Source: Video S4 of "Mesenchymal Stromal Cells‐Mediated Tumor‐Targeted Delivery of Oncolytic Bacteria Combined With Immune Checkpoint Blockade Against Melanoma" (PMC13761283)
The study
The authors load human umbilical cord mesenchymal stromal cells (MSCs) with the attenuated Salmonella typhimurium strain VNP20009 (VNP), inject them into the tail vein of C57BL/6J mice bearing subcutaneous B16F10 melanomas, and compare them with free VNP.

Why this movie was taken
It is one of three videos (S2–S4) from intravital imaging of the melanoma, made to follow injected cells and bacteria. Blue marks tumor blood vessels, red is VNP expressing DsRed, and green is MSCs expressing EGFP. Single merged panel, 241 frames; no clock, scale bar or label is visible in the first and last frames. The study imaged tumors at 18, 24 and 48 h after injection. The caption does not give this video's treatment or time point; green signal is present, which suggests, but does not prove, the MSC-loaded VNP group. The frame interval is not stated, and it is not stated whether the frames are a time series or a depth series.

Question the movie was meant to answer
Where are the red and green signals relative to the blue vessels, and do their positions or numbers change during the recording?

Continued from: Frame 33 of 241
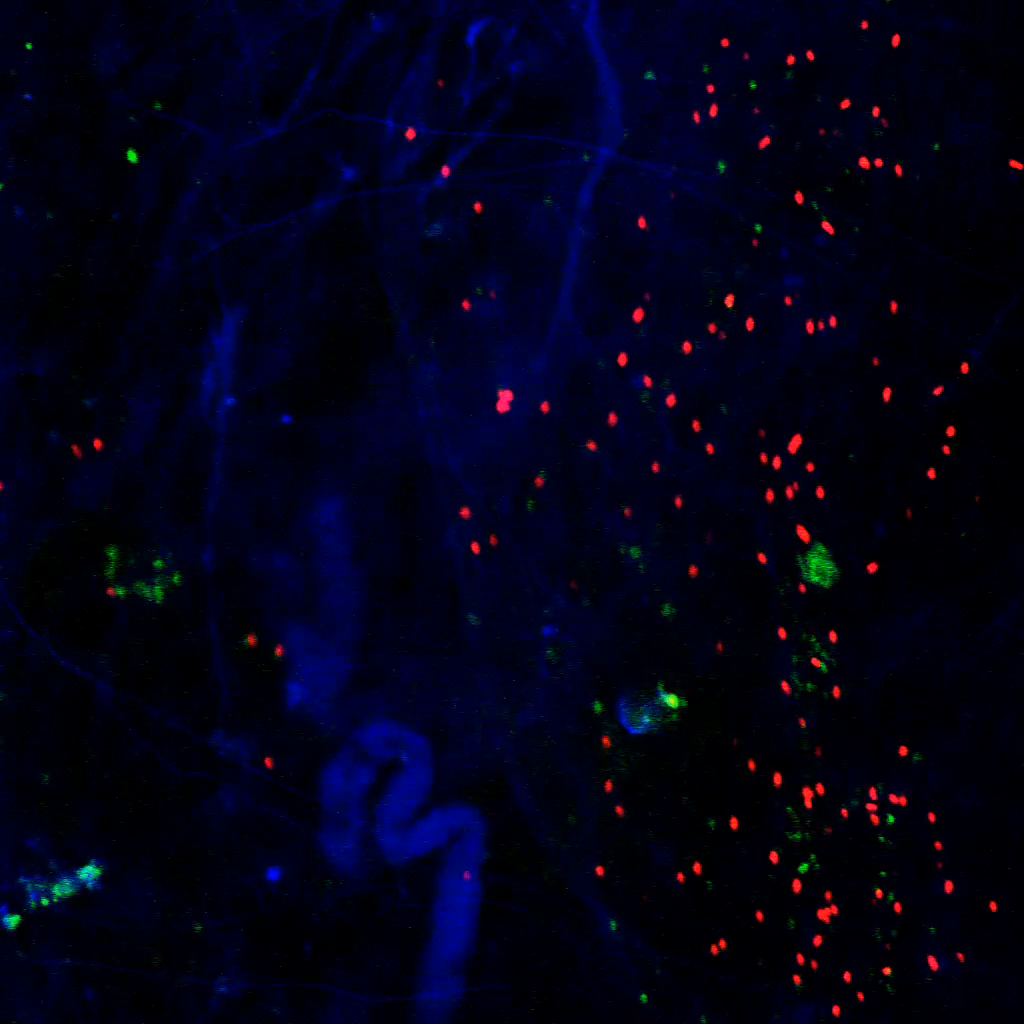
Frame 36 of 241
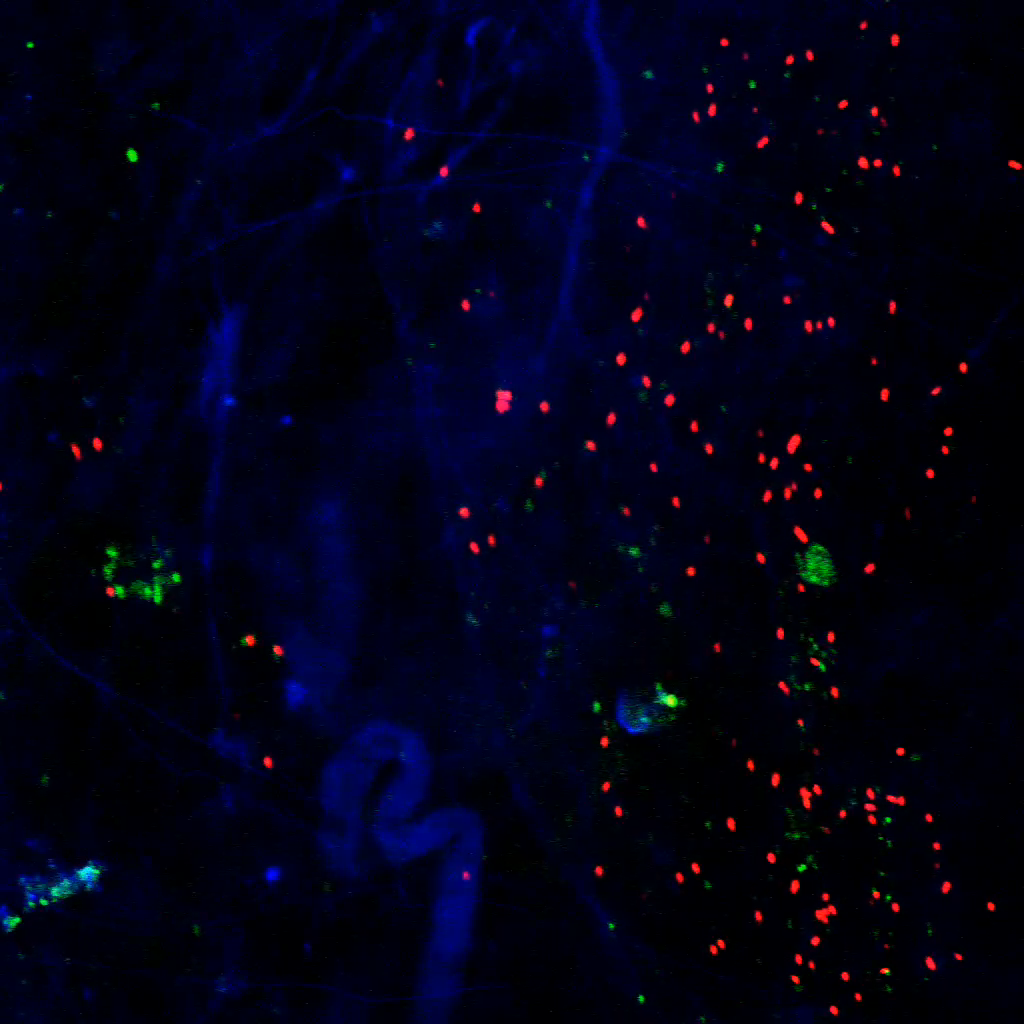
The tumor finishes this displacement and eases back toward its resting depth, with its bacteria and EGFP-bearing material still in place. The EGFP ring and both DsRed-EGFP pairs are faintest one frame after the previous view, then recover over about two frames as the looped vessel and wide segment weaken. The earlier one-frame return was therefore not typical. Breathing remains the likeliest cause, but the variable timing could reflect different sampling of each breath or slower tissue relaxation.

The ring regains the same lobes and attached DsRed body, so its dimming was not loss of EGFP from a breaking cell. The DsRed body over the loop also recovers, again fitting an off-center position.

At the end of the wide segment, a compact vessel-channel body sharpens as the lumen fades. It therefore probably lies nearer the ring's depth, perhaps as a small vessel cut across or a dye-laden phagocyte. No release, uptake or directed bacterial movement is evident.

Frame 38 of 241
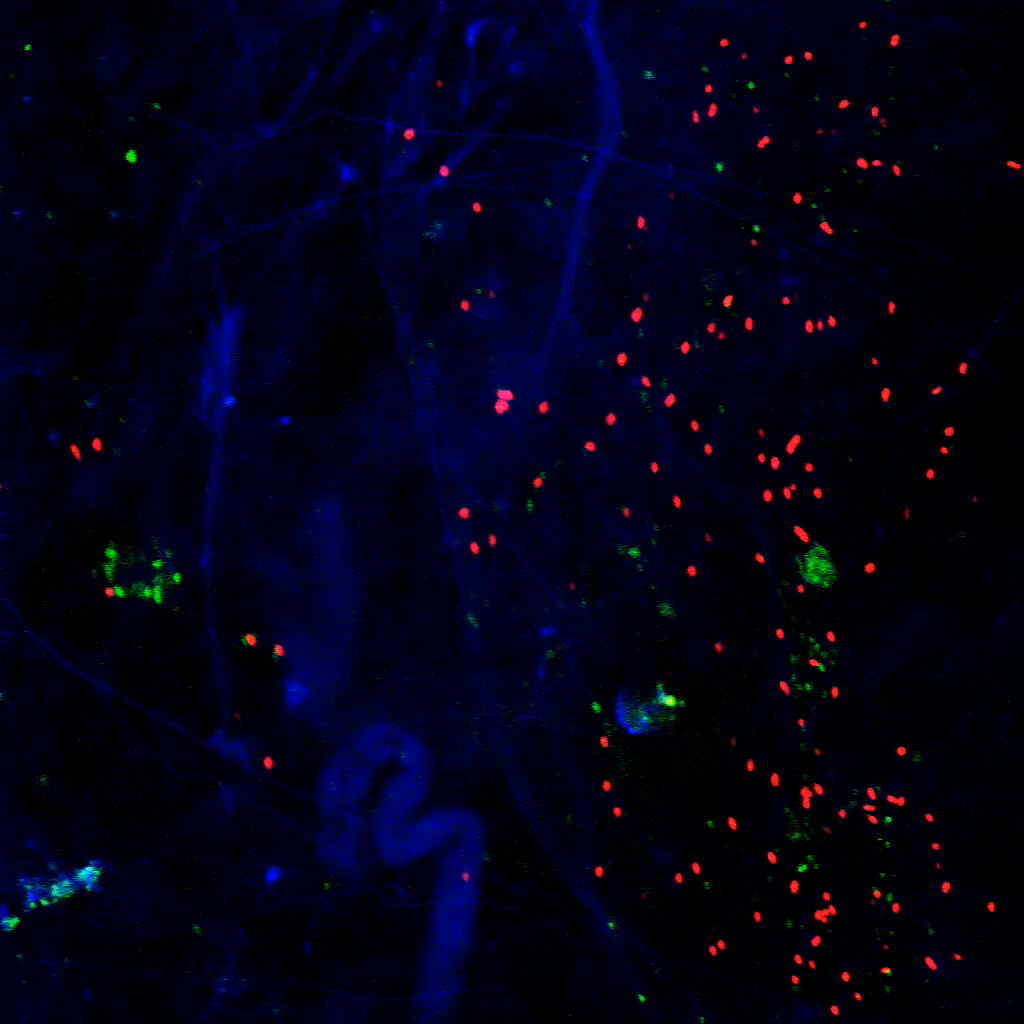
The tumor has settled at its resting depth, and its bacteria and EGFP-bearing material do not rearrange. The EGFP ring and the wide segment hold steady, so the displacement was already over. The long, thin vessel through the middle of the field becomes easier to follow past its three nearby DsRed bodies, but this happens all at once while the plane is steady, as the video's compressed image refreshes, so it is not evidence of new growth or refilling. The three bodies keep their spacing and do not advance along the vessel, so if any are inside, they are probably lodged rather than flowing.

The large two-lobed DsRed body also carries more vessel-channel signal than most bodies. It may be a bacterial cluster in or against a small vessel, or inside a dye-laden phagocyte; overlap in depth remains possible. Its lobes stay together, and no release, uptake or division is evident.

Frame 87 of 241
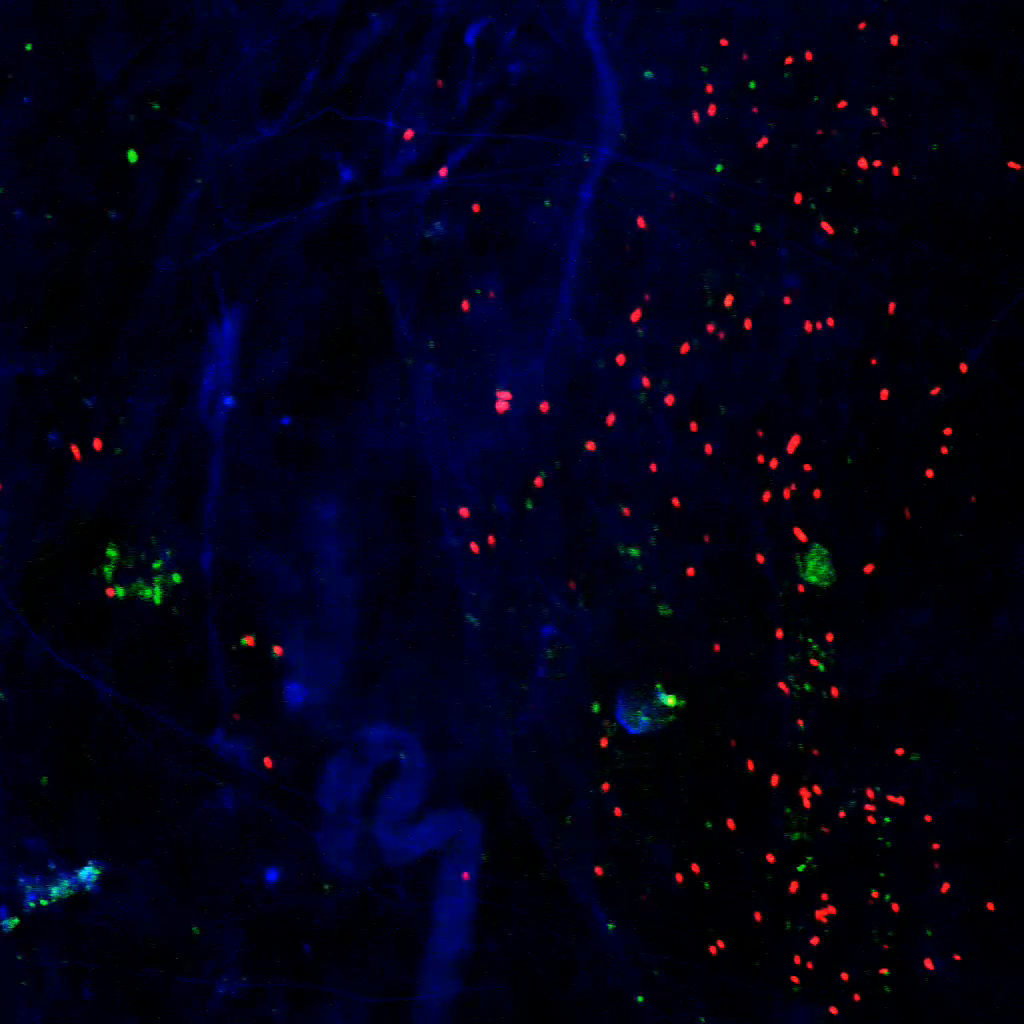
The melanoma returns to essentially the same state after 49 more frames: it keeps moving in depth while its bacteria and EGFP-bearing material stay where they were. The rhythm quickens within this interval, from displacements 11–13 frames apart to 7–8, as faster breathing would do, though a change in sampling would look the same. The latest displacement follows about five steady frames, peaks within about two, and is nearly reversed two frames later, which again fits a breath. If so, five breaths have passed, probably several seconds, unless sampling aliases a faster rhythm.

That longer test strengthens the case for confinement. In other work, free Salmonella swim tens of micrometres per second in liquid, yet the DsRed bodies keep their neighbours and are only rocked together by about a third of a body length with each displacement. VNP20009 is reported to be chemotaxis-defective (PMC5464893), but that alone would not immobilize it, so matrix or host cells probably hold the bacteria.

The EGFP ring keeps its lobes and attached DsRed body, and both DsRed-EGFP pairs persist, supporting physical attachment or shared enclosure. No release, uptake, division or vessel remodeling is evident; the time is probably too short for division.

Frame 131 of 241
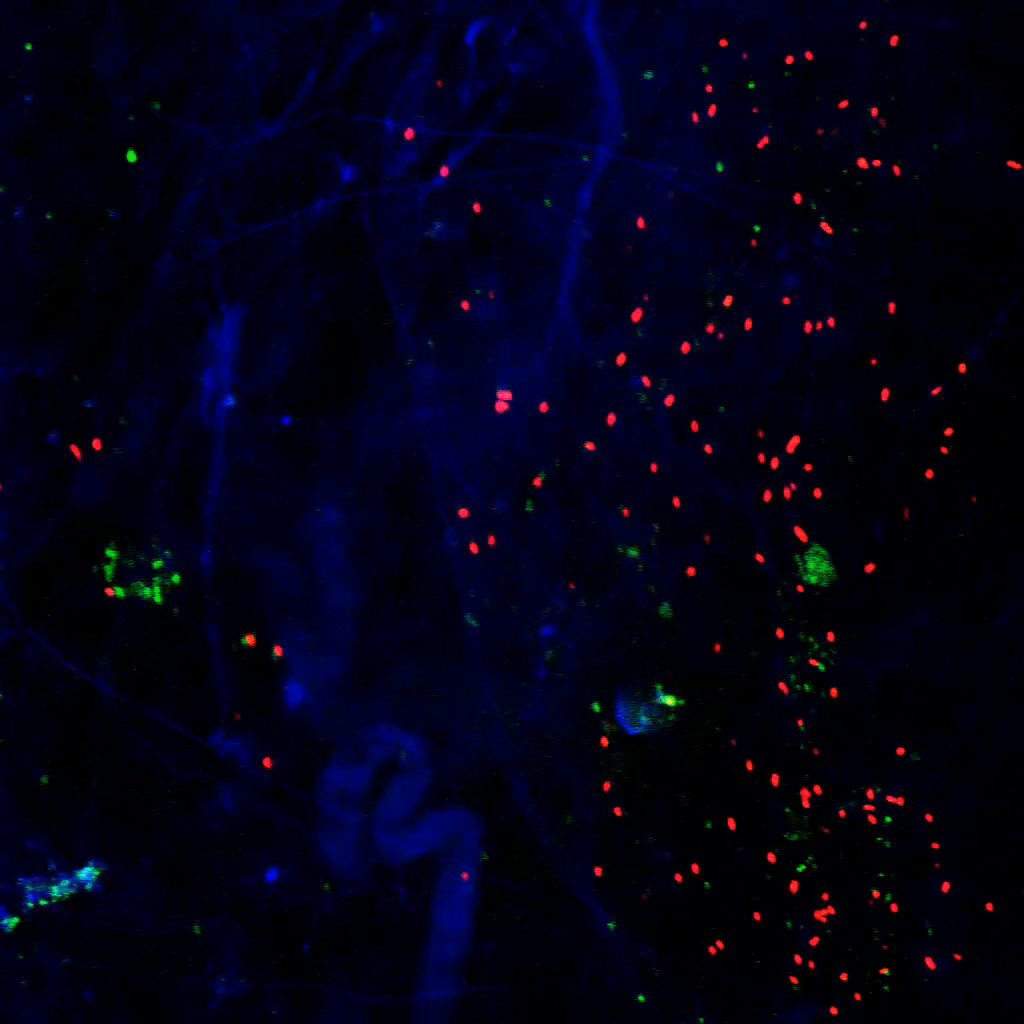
The tumor is in the same state 44 frames later: bacteria and EGFP-bearing material are still held in place while the tissue keeps moving in depth. A hold of about five frames, a two-frame excursion and a return over the next two fits a regular breath. At an anesthetized mouse's usual rate, this interval would last only several seconds, so stable bacterial numbers say little about growth.

The EGFP ring recovers the same lobes and attached DsRed body, and both DsRed-EGFP pairs persist, with no visible release or uptake. As the wide segment strengthens beside these pairs, they dim, so they probably lie at a different depth from its lumen, close to the vessel but not carried in its stream. This would suit perivascular phagocytes or carrier remnants outside the blood, though small unlabelled vessels remain possible.

The two-lobed DsRed body briefly looks fused during the jolt, then shows two lobes again, so motion, not division or merging, explains the change.

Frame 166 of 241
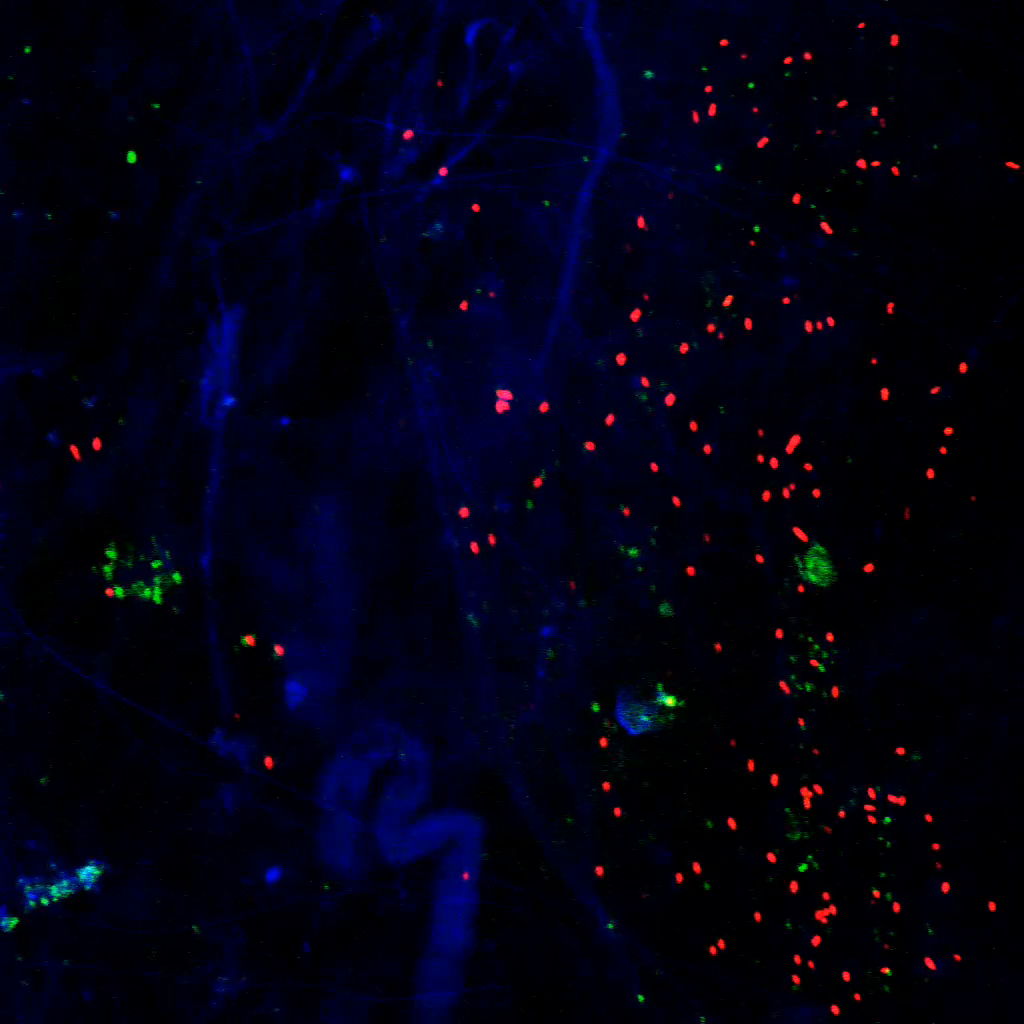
The tumor is unchanged in state: bacteria and EGFP-bearing material hold their positions while the tissue keeps cycling in depth. One pause, about ten frames, is twice as long as recent ones, and no DsRed body leaves its neighbours during it, the best test of motility so far. The excursion that ends it peaks within about three frames, recovers partly in the next, then settles over one or two more, as soft tissue relaxing after a breath would.

At the peak, the wide vessel segment broadens and extends almost to the looped vessel, so the two are probably parts of one tortuous vessel that leaves the resting plane between them. The compact vessel-channel body lies at this junction and merges with the widened lumen, which now favors a bend or branch over a separate dye-laden phagocyte, though overlap in depth remains possible.

The elongated patch with both EGFP and vessel signal dims much less than the EGFP ring, so it probably spans more depth or lies deeper. The ring and both DsRed-EGFP pairs return intact, with no visible release, uptake or change in bacterial number.

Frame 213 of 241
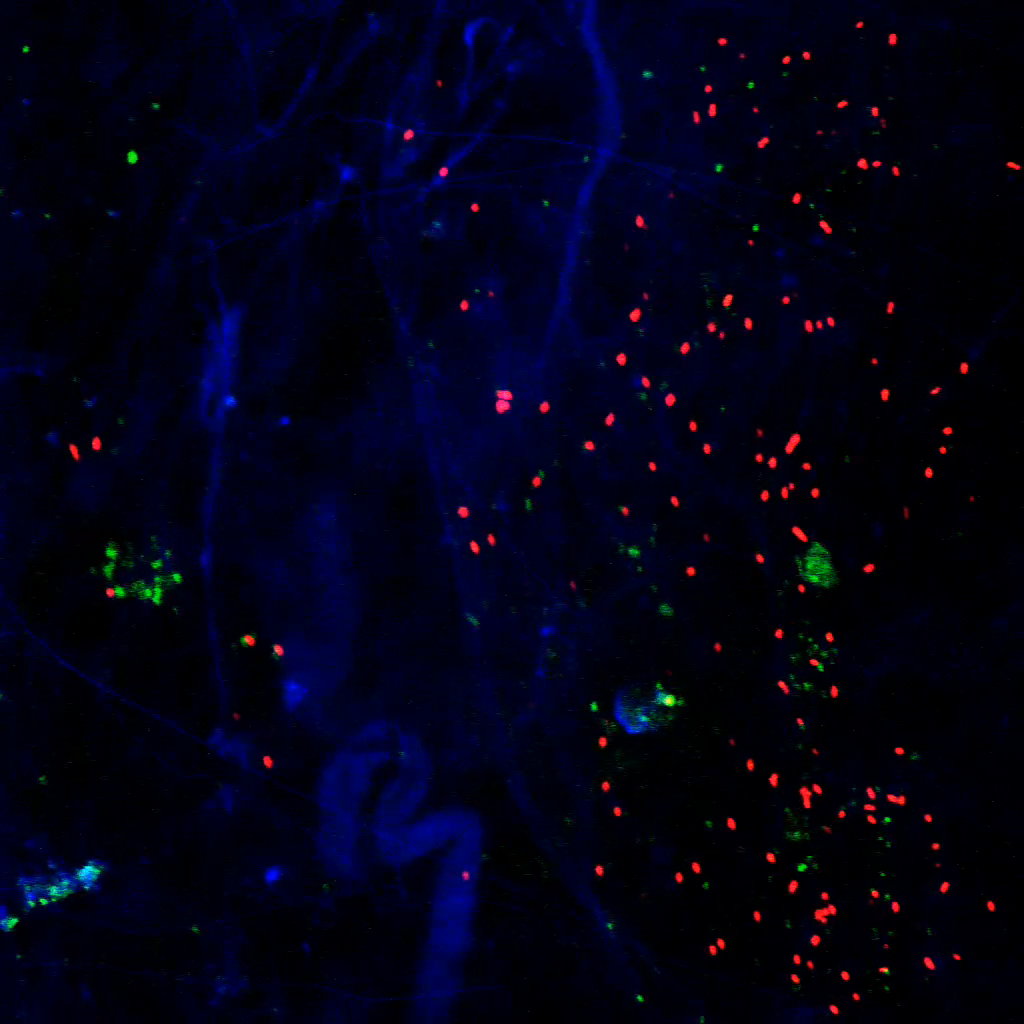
The melanoma is still in the same state 47 frames later: its bacteria and EGFP-bearing material remain fixed relative to each other while the tissue cycles in depth. The cycles are seven to nine frames apart, the latest with one to two frames of displacement, a two-frame peak and a mostly one-frame return. If each cycle is one breath, six have passed here and the recording probably covers well under a minute. Salmonella takes at least 20 minutes or so to divide, so constant numbers cannot separate growing from dormant VNP.

Dark gaps in the looped vessel's lumen still change pattern while its walls stay fixed, so blood cells are probably still passing and the vessel is perfused. The DsRed body over it keeps its place.

The two-lobed DsRed body stays bright at the peak while nearby single bodies fade. It therefore probably spans more depth, as a thicker bacterial cluster or a bacteria-laden cell would, or lies slightly deeper. The EGFP ring and both DsRed-EGFP pairs again recover intact, so their association outlasts repeated tissue strain, but this shows neither release nor uptake. No bacterium visibly enters or leaves a vessel.

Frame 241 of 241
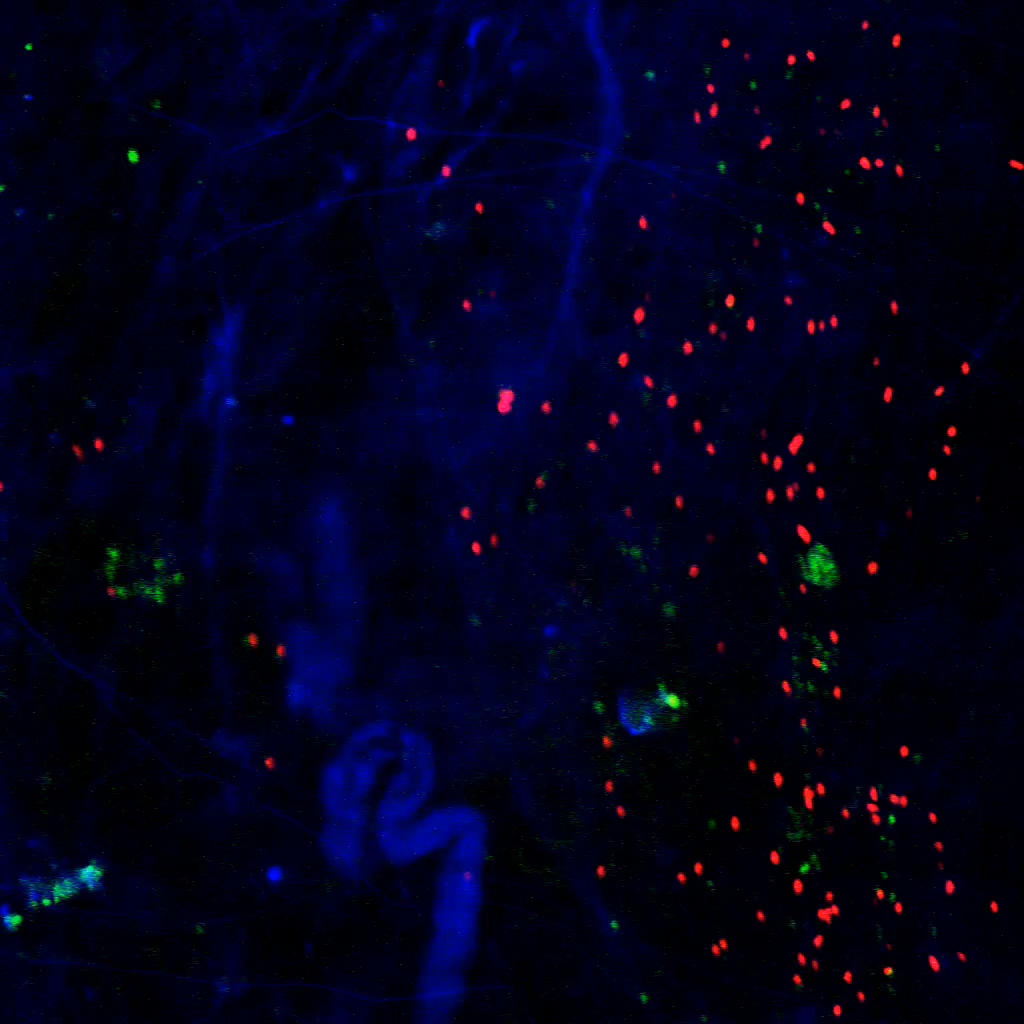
The melanoma ends in the state it began: its bacteria and EGFP-bearing material are still held in place while the tissue starts another probable breath. After about five steady frames, the EGFP ring and both DsRed-EGFP pairs dim over two frames as the looped vessel and wide segment strengthen, with the body over the loop fading as before. The whole tissue slips slightly sideways with the displacement, and no bacterium arrives or leaves.

The recording spans 25 complete displacements and the start of another, spaced 7–13 frames apart, probably under a minute if each is a breath. Over that time, bacteria concentrate away from the visible vessels, a few lie on or beside them, and neither bacteria nor EGFP material shows net migration or a change in number: DsRed bodies end within a small fraction of their own length of where they started. The lasting DsRed-EGFP pairs fit carrier remnants or phagocytosed debris, but MSC delivery, bacterial release and escape from blood must have happened earlier, if at all; none is witnessed here.

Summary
This B16F10 melanoma has an uneven vasculature, with a wide, tortuous vessel lying among thin, straighter branches. Dark gaps that shift within the wide vessel's dyed lumen are probably passing blood cells, so it is perfused. Well over a hundred DsRed bodies, single VNP, clusters or bacteria-laden cells, lie mostly where vessel signal is sparse. EGFP is confined to a ragged ring, a rounder body, mixed-signal patches and scattered puncta, possibly MSCs, their remnants or partly autofluorescence. The ring resembles the granular EGFP cells in another recording from this study, so it may be one cell rather than debris.

From frame 1 to 241, bacteria and EGFP-bearing material keep their neighbours. The tissue repeatedly shifts in depth, so the ring and DsRed-EGFP pairs dim as the wide vessel strengthens (frames 9, 33, 241), then recover (frame 131). The repeated return fits a time series and probably breathing. There are 25 complete displacements and the start of another, usually 11–13 frames apart until about frame 70, then mostly 7–9, with longer gaps near frames 110–120 and 137–160. Real time is unknown. Rates of roughly 70–260 breaths per minute, reported under propofol and light isoflurane (PMC8493718), would make the movie about 6–22 seconds, too short to judge bacterial growth.

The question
The movie answers this partly. Its positions are clear: most DsRed bodies lie away from visible vessels, while a few lie on or beside thin vessels and one overlies the looped vessel, probably off its lumen's center (frames 1, 9, 33). Most DsRed bodies stand apart from EGFP: 25 of 136 lie within about one body length of it, not clearly more than the 12–25 expected by chance. One body touches the ring and two pairs persist (frames 1, 131, 241). Neither population visibly migrates or changes in number; DsRed bodies end within a small fraction of their own length of their starting places, and the brightness changes follow tissue displacement. One plane cannot prove that bacteria have left the blood, because unperfused vessels would be dark, and the finest vessel-channel lines may be matrix fibers. The movie shows no MSC delivery, bacterial release or vessel crossing, and does not establish treatment or time after injection.

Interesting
1. DsRed bodies and EGFP puncta share an elongated tract in the vessel-poor region (frames 1 and 241). It could be a matrix channel, or a blocked vessel where carriers lodged and broke up. Confidence is low; CD31 staining, collagen imaging and a human-cell marker would test this.

2. The two DsRed-EGFP pairs survive repeated tissue displacement (frames 1, 131, 241). Their EGFP is brighter than spill and off to one side, and they lie where both signals are sparse, so they probably share an attachment or enclosure. I am moderately confident of the association, but not whether it is an MSC remnant or a host phagocyte, and across the field contact is near chance. Staining for human mitochondria, F4/80 and LAMP1, with free-VNP controls, would separate these.

3. The displacement rhythm quickens near frame 70. Breathing may have sped up as anesthesia lightened, though uneven sampling could contribute. I am fairly confident the spacing changed, but less so of the cause. Timestamped imaging with a respiration sensor would test it, and breath-gated volumes would place bacteria relative to vessels.

